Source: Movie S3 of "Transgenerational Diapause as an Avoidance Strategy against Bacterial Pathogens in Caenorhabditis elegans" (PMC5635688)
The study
The authors grow C. elegans for successive generations on lawns of different bacteria, harmless or pathogenic, and measure population growth and the number of dauer larvae (a non-feeding, stress-resistant larval stage that survives 1% SDS).

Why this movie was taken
It shows a culture of second-generation (F2) animals feeding on E. coli, the usual laboratory food (strain OP50 in this study), before the population is treated with 1% SDS to count dauers. Companion movies show cultures on two pathogens. Worms are presumably wild type (N2); the caption does not say. In the standard assay, five L4 hermaphrodites are placed on a seeded 90-mm agar plate at 20°C and the mixed-age population is scored after 8 days. The authors note that all plates still have bacteria on them. Single greyscale view, apparently through a stereomicroscope, with no fluorescent marker. Frame interval, playback speed and scale are not given; about half of the frames are duplicates.

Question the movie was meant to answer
What do F2 animals on this food look like, and how do they move, before SDS treatment?

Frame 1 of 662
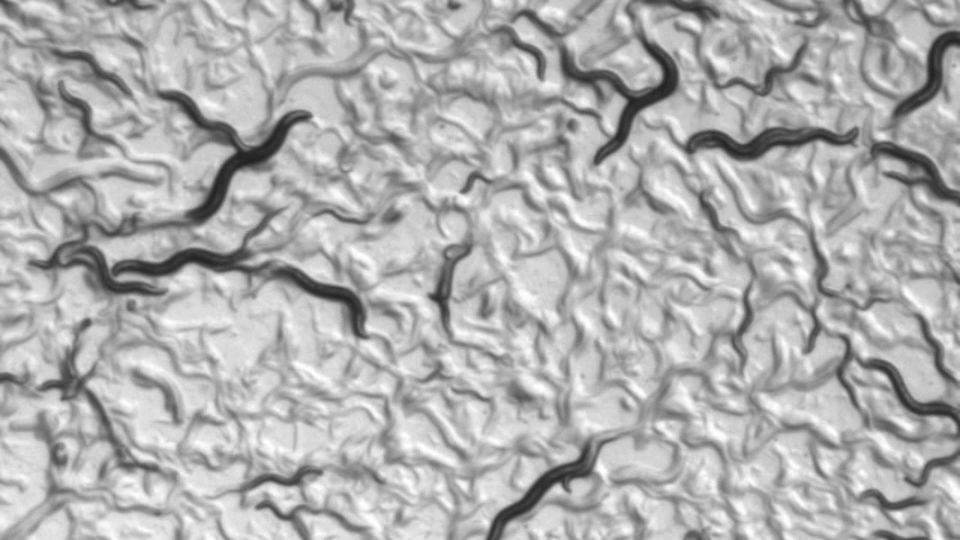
This is a crowded, mixed-age C. elegans population whose growth depends on bacterial food. Each worm sucks in bacteria with its muscular pharynx, grinds them and absorbs them in the gut. It crawls on its side by passing dorsal-ventral bends along body-wall muscle. Self-fertile hermaphrodites multiply quickly, so crowding rises as food falls. From other work, young larvae weigh food against secreted ascaroside pheromone through sensory neurons; when pheromone is high and food scarce, reduced TGF-beta and insulin signalling lets the receptor DAF-12 direct them into dauer. Dauers seal the mouth and build a resistant cuticle, which is why they survive SDS. The experiment asks how diet shapes that choice across generations.

Here, several generations or stages appear to coexist: a few thick, opaque worms, probably adults or late larvae, lie among many thinner, smaller ones. Most hold the smooth curves of crawling, and some touch or overlap. Furrows cover nearly the whole surface, recording heavy past traffic, so the animals have foraged widely rather than staying in one patch. Remaining bacteria cannot be judged from this texture, though the authors report some. Thin worms could be ordinary larvae or dauers; shape alone cannot decide, and movement is still to be seen.

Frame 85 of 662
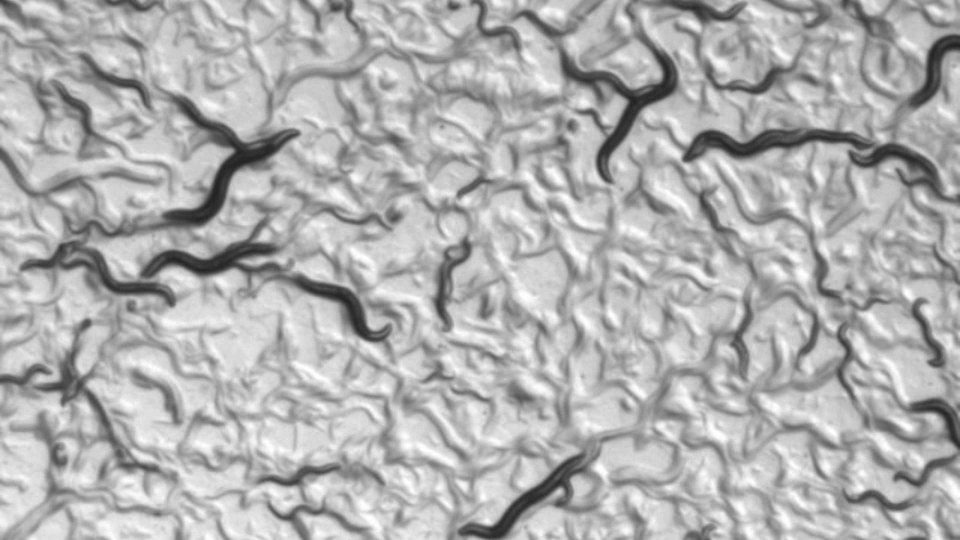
The worms are alive and crawling, in short, local movements. In many animals, body-wall muscles are driving bends along the body: one thick worm on the left slides forward or back by a fraction of its length, and another near the right edge travels about half a body length along its path. One large worm's tapered end sweeps up and then straightens again while the rest of its body slips the other way. This could be a head probing for food during a reversal, or a trailing tail; I cannot tell which end it is.

In other work, dopamine and serotonin signalling slows worms on bacteria, so they dwell and feed with small advances and reversals. This looks compatible, but pharyngeal pumping is not resolved and no real-time speed can be given. Several thin worms also shift and rebend without visible prodding. That weakly favours active larvae over resting dauers, though dauers can crawl too. The furrows stay fixed while worms move among them, supporting the earlier reading that they are tracks.

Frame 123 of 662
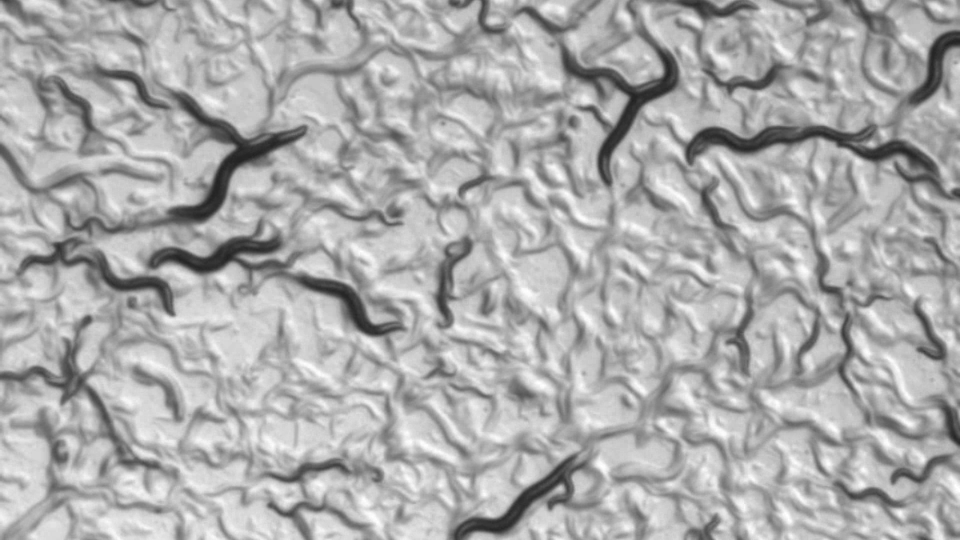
Most of the larger worms are staying put and moving one end, as dwelling, feeding animals would. The thick worm touching a thinner one on the left keeps its mid-body almost fixed while its slender pale end dips, then lifts and reaches forward. A neighbour below unbends its hooked tip until it points outward. In other work, head and neck muscles are controlled more independently than the rest of the body wall, so a worm can sweep its nose through bacteria without travelling. That probably explains these movements, but head and tail are still not distinguishable with certainty, and no swallowing is visible.

Other animals do travel: a thin worm at upper left slides about a quarter of its length along its own curved path, and a thick one at the right edge crawls mostly out of view. This mix suggests that individuals differ in locomotor state. The thin worm's unprompted crawling again fits an active larva without excluding a dauer.

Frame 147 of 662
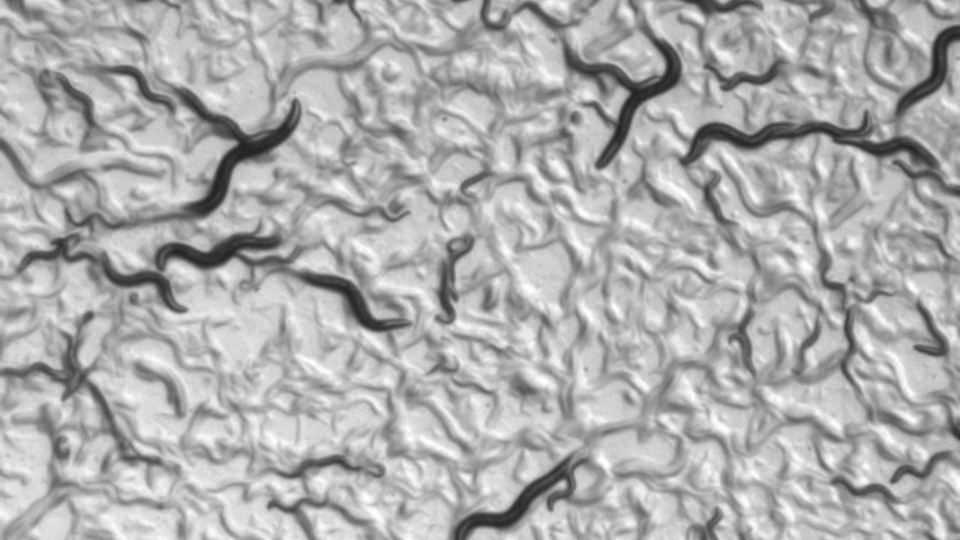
The larger worms are still dwelling, making small bends and short slides. In the thick worm at the junction on the left, the slender pale end curls steadily upward while the opposite end draws in along the body's path. The whole animal therefore creeps a short way toward the bending end, rather than only sweeping its nose as in the last interval. This end leads, and its paler interior could be the pharynx ahead of the dark gut, so it is probably the head. A slow reversal led by the tail remains possible.

The thick worm that was crawling out lower down the right edge does not return. A different thick worm, at the upper right edge, slides further into view with its lower end leading. It had earlier drawn back a little, so this animal has changed direction. In other work, command interneurons switch the motor circuit between forward and backward crawling, and brief switches help keep a worm on food. Nearby, another worm flexes its pale end upward while its mid-body stays nearly fixed. Many thin worms barely shift, which cannot separate quiet larvae from dauers.

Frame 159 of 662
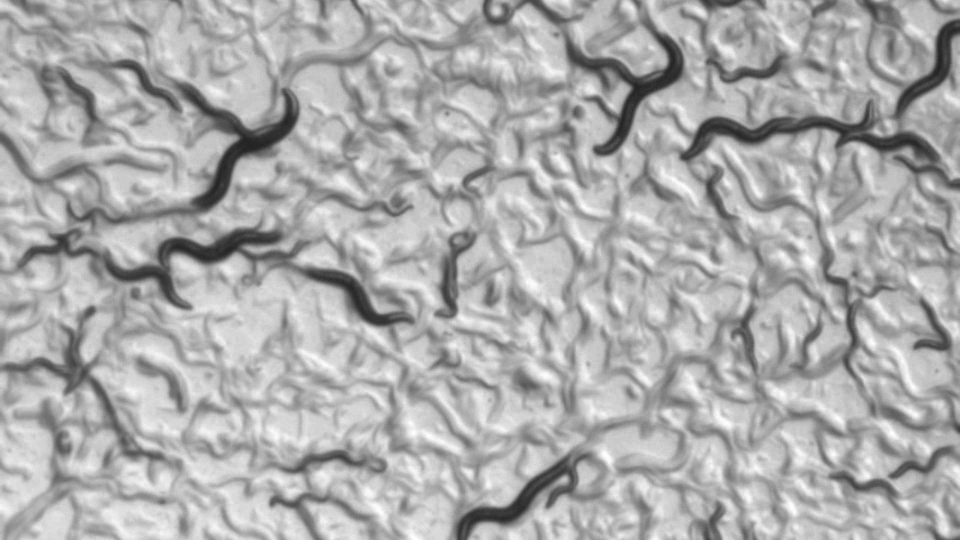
The large worms stay in their local, dwelling-like state, bending their ends far more than they travel. In the thick worm at the left junction, the slender leading end curls further back toward the body while the opposite end draws in only slightly, so its earlier creep continues weakly. Because the same end still leads, the forward-crawling reading gains a little support, but a slow reversal remains possible.

In the pair of touching worms at upper right, the free tapered end swings from nearly straight into a sideways hook while the rest of the animal barely moves. This is probably head muscle steering the nose through food, though it could be a tail flick. The worm at the upper right edge continues inward at about its previous pace for most of the interval, then halts in the last few frames, so its return ends in a pause rather than a renewed retreat. Most thin worms keep their postures; the small shift they share with the tracks is movement of the view, so it gives no evidence of crawling.

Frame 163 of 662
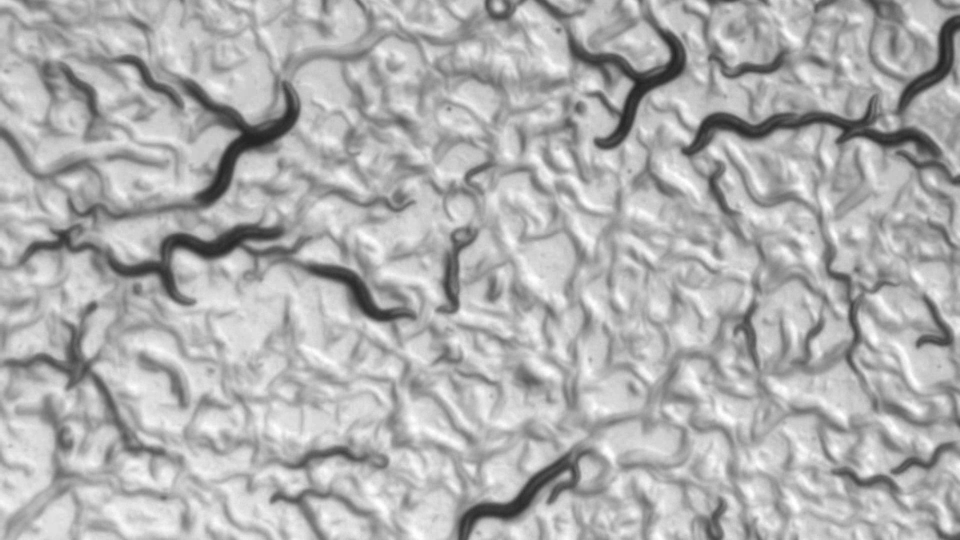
The large worms stay in the dwelling-like state, and over this short interval their body-wall muscles mostly hold the bends they already had. The slender leading end of the thick worm at the left junction pushes slightly further along its curl while the opposite end barely draws in. Its creep has therefore nearly stalled, which adds little to the choice between forward crawling and slow reversal.

Just below, the worm with the hooked tip turns that tip slightly outward, and one of the touching pair at upper right keeps its end hooked rather than swinging it back. Held bends like these probably reflect sustained muscle tone on one side of the body, though neither end is firmly identified. The worm at the right edge is still paused. The thin worms move no more than the tracks beneath them, so this interval cannot separate resting larvae from dauers.

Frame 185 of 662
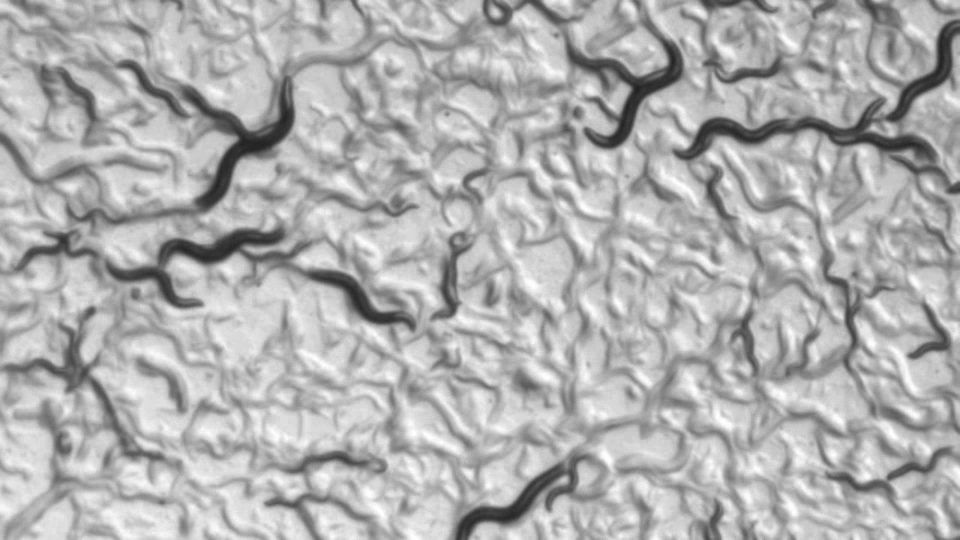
The large worms remain in the dwelling-like state, but several now change bends they had been holding. In the thick worm at the left junction, the leading end gradually uncurls and reaches outward while the mid-body and opposite end stay nearly fixed. During forward crawling a tail largely follows the body's path, so an end that bends and straightens on its own is more probably a head. Relaxation on one side of its neck and contraction on the other would produce this sweep.

Just below, the hooked tip opens outward too, mostly late in the interval. One of the touching pair at upper right does the opposite, deepening its hook, so the animals are not sharing one rhythm. The worm at the right edge ends its pause and creeps further back into view, resuming its earlier direction.

Most thin worms barely move relative to the tracks, so their stage remains unresolved. Feeding would fit these sweeps, but ingestion is not visible.

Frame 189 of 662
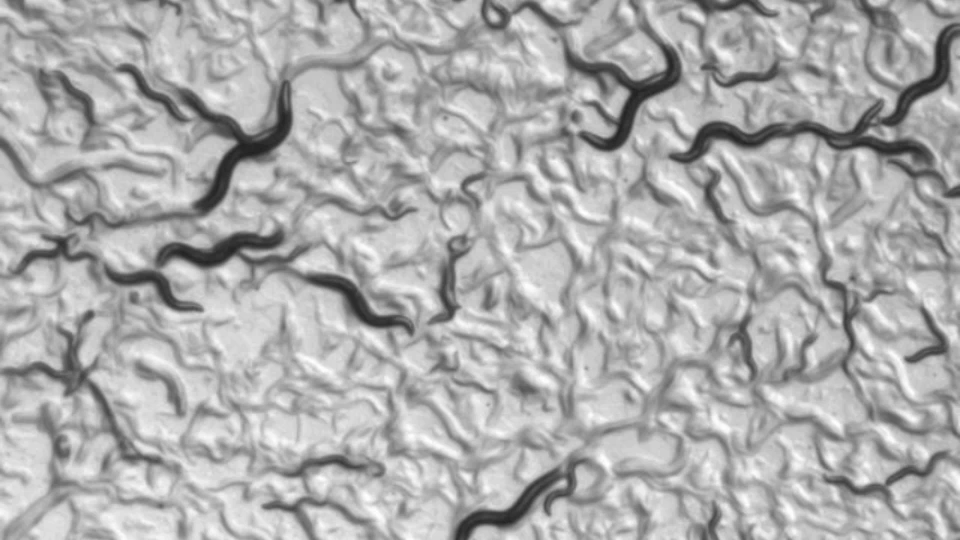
The large worms stay in the dwelling-like state, and over these few frames most body-wall muscles simply hold their existing bends. The exceptions are at the tapered ends. In the worm below the left junction, the formerly hooked tip straightens a little more, continuing its outward sweep, and the bend of its body draws slightly away from the thicker neighbour it was touching. In the touching pair at upper right, the hook that had been deepening now starts to open, suggesting that contraction is easing on the bent side. Alternating bends like this fit a nose searching locally, but a tail remains possible and feeding is not visible.

The thick worm at the left junction now keeps its outstretched end still, so its sweep has paused. The right-edge worm still slips slightly further inward, so its slow slide continues through this short interval. Most thin worms move only with the tracks, which reflects a shift of the view rather than crawling, and their stage is therefore no clearer.

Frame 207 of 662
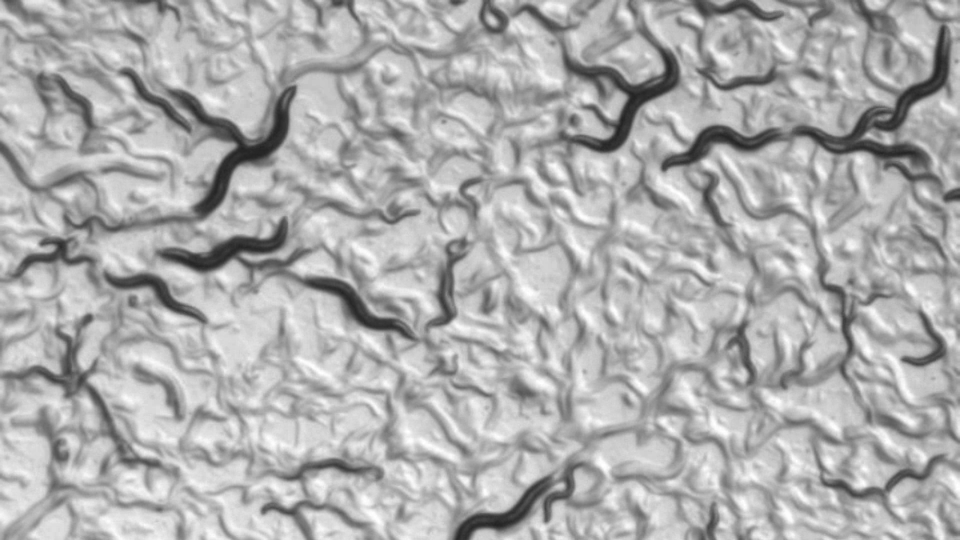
The larger worms remain in the dwelling-like state, but more of them are now redistributing their bends. In the thick worm below the left junction, one end flexes steadily upward while the opposite, down-curved end straightens, and the mid-body barely travels. Contraction and relaxation on opposing sides are probably shifting along the whole body, not only in the neck. One of these ends must be the tail, so bending at an end cannot by itself identify a head. Its smaller neighbour extends its tip further and flattens its bend.

In the touching pair at upper right, the hook continues opening until that end points outward. The worm at the right edge creeps further into view, so its return is sustained, and its trailing end now appears. That end is pale and tapered, like a head with its pharynx ahead of the dark gut, so this slow slide is probably a reversal. Nearby, a long worm and the animal it lay end to end with draw apart, opening a gap, and the second animal's pale tip reaches the right-edge worm. Thin worms mostly stay put, leaving their stage unresolved.

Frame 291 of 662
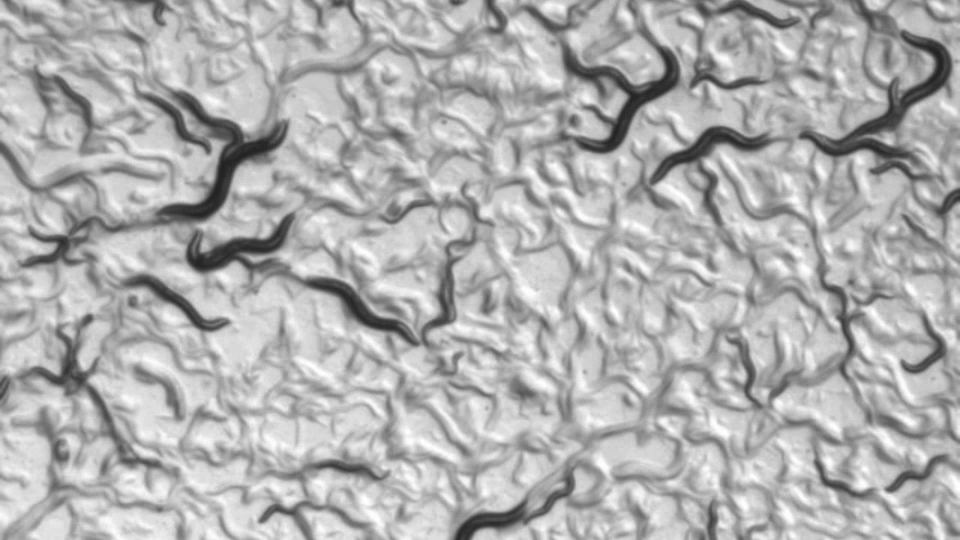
The thick worm at the left junction has switched direction. For about half the interval it holds its posture; then its dark, opposite end advances into an existing furrow while the slender pale end draws in behind, the whole body following one path. If the pale end is the head, as its pharynx-like interior suggests, this is a reversal: command interneurons would have shifted drive to the backward motor neurons.

Its neighbour below keeps its mid-body almost fixed while its pale left end curls into a tight hook, so muscles on one side are shortening strongly there, probably in a head sweep. The smaller worm under it slides a fraction of its length, pale tip first, then bends that tip. A thin worm beside the junction also slides forward and steers its leading tip, which fits an active larva without excluding a dauer.

At upper right, the animal that parted from the long worm glides along the right-edge worm's flank, pale tip first. The right-edge worm curls its own pale end inward and then extends it, while its other end stays put at first. Such sweeps fit head steering before forward travel. The touching pair barely moves, so locomotor states still differ between individuals.

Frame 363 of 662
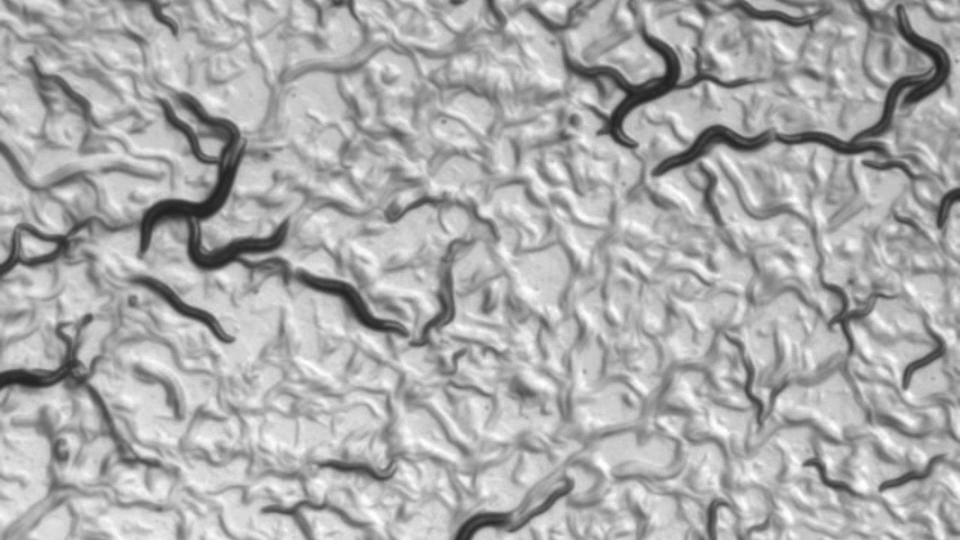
Several larger worms are now moving more than the dwelling pattern implied. The thick worm at the left junction sustains its apparent reversal: its dark end leads throughout while the pale end withdraws along the body's path. The leading end then bends sharply away from the furrow, so the furrow was not simply steering it. That end tapers to a point, as a tail would, which favours continued drive to the backward motor neurons, though I cannot exclude a head steering forward.

Its neighbour's tight hook opens until the pale tip reaches the larger worm's mid-body, and a thin worm beside the junction advances and turns its tip into the same animal. Such contacts could excite touch neurons, but no clear withdrawal follows.

At upper right, one of the touching pair draws in its lower end and swings it across. The gap beside the long worm closes because a third thick worm slides into the path just vacated, not because the long worm returns. The vacating animal crawls on, pale tip first, along the inner side of the right-edge worm, which advances its own pale end upward as its other end withdraws, probably crawling forward. Another thick worm crawls in at the left edge. Several thin worms rebend unprompted; this fits active larvae without excluding dauers.

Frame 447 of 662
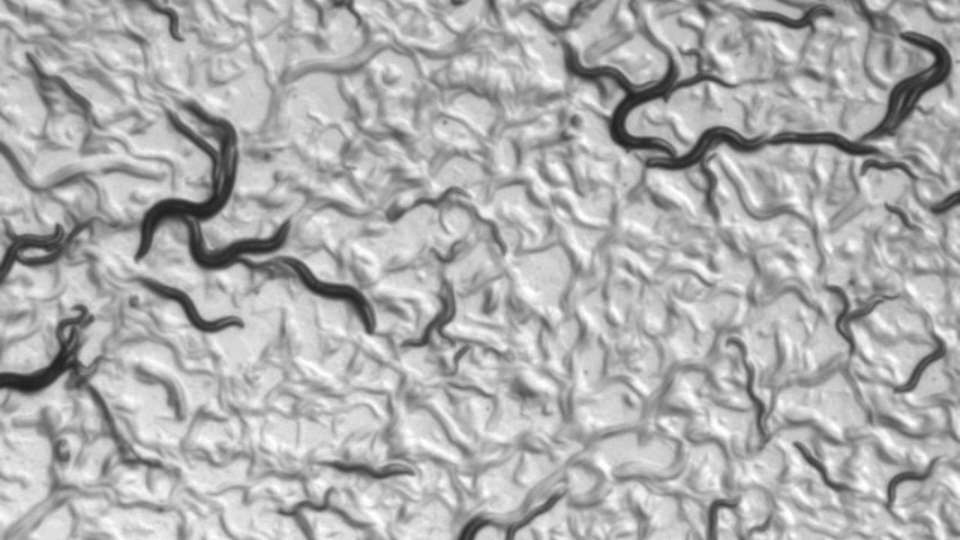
Local dwelling now coexists with clear travel. In the touching pair at upper right, one thick worm slides about a third of its length, its lower end leading toward the neighbouring long worm while its upper end withdraws. A paler groove marks the path it vacates, which supports reading the furrows as tracks. Body-wall bends are passing along this animal, but forward crawling and reversal remain indistinguishable.

The right-edge worm now changes direction: its darker lower end slides out while its pale upper end draws back around the bend, probably a reversal. The animal that followed it lies along its inner side, so the two bodies share one curve.

Below the left junction, another large worm slides back toward the junction and bends its trailing end, so it too travels along its own path. By contrast, the thick junction worm nearly stops, so its apparent reversal is at least paused.

The smaller worm nearby sweeps its pale tip upward and then outward. The worm entering at the left edge advances into the thin animals there without driving them clearly away. Several thin worms rebend, still compatible with active larvae or moving dauers.

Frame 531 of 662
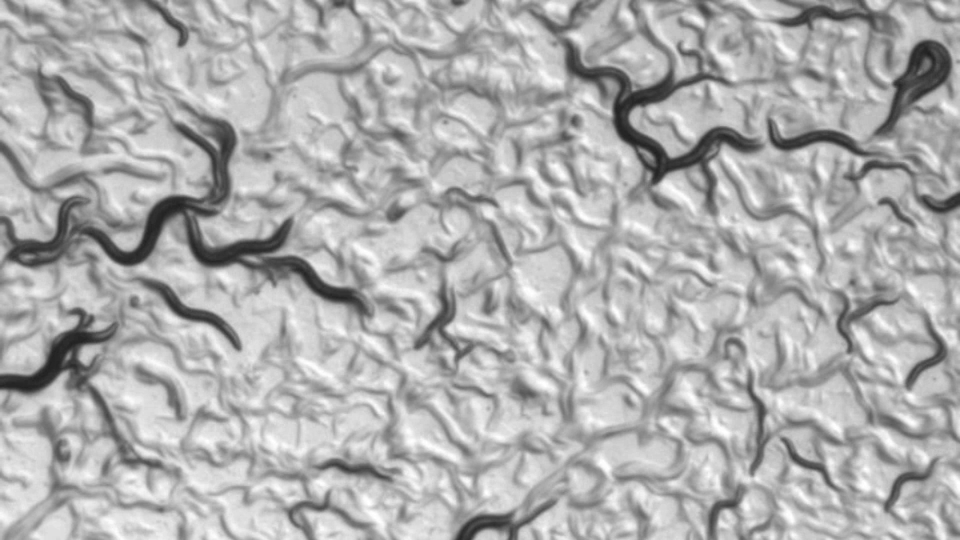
The thick junction worm resumes travel in the same direction after its near-stop. Its dark end steadily advances toward the thin worm at the left edge while the pale end slides out from beside its thinner neighbour. The leading end curves the opposite way as it advances, as expected when alternating dorsal-ventral contractions drive crawling. In other work, reversals on food are usually brief, so this long one-way travel weakens the backward reading, although the pale, pharynx-like trailing end still favours it.

Near the upper right edge, the thick worm that had been backing up curls its upper end, pale when last clearly seen, into a hook and closes it into a tight loop. The tip meets the bodies of this worm and its partner, then just begins to emerge on the far side. This is probably an omega turn, the deep ventral bend used to reorient; in other work, such turns tend to follow long reversals (PMC3614513). The partner lying in the same curve makes the two outlines hard to separate.

Larger worms beside it and at the lower left rebend their ends. A thin worm at lower right slides along its path, leaving a pale groove, again compatible with an active larva or a moving dauer.

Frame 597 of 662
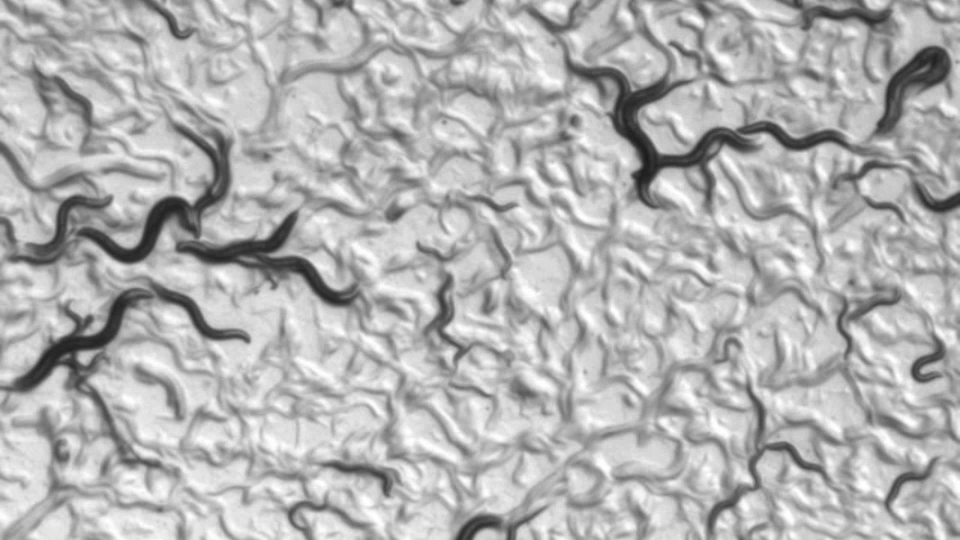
Deep turning joins travel and local searching. At upper right, the looped worm carries its probable omega turn through: the tip that had just met the bodies pushes out beyond them, bends, and runs back down along its partner, while its trailing end is drawn up toward the loop. The body is therefore following its leading end around the bend onto nearly the opposite heading. The overlapping partner leaves some doubt about each outline.

The thick worm entering at the left edge crawls steadily inward: its leading tip sweeps up, then bends over until it reaches the smaller worm below the junction, while its body follows along the curve. Body-wall bends are probably being passed back from a steering head, although the leading end is not identified for certain.

The junction worm has stopped travelling. Its dark end and mid-body hold still while its pale end swings sharply downward, which modestly favours that end being a head searching after a reversal. Its neighbour's tip withdraws from the junction and straightens.

The thick worm that filled the gap at upper right advances until its tip overlaps the end of the long worm, with no obvious withdrawal. Several thin worms extend or hook their tips, and one at lower right slides into contact with another; their unprompted movement still does not exclude dauers.

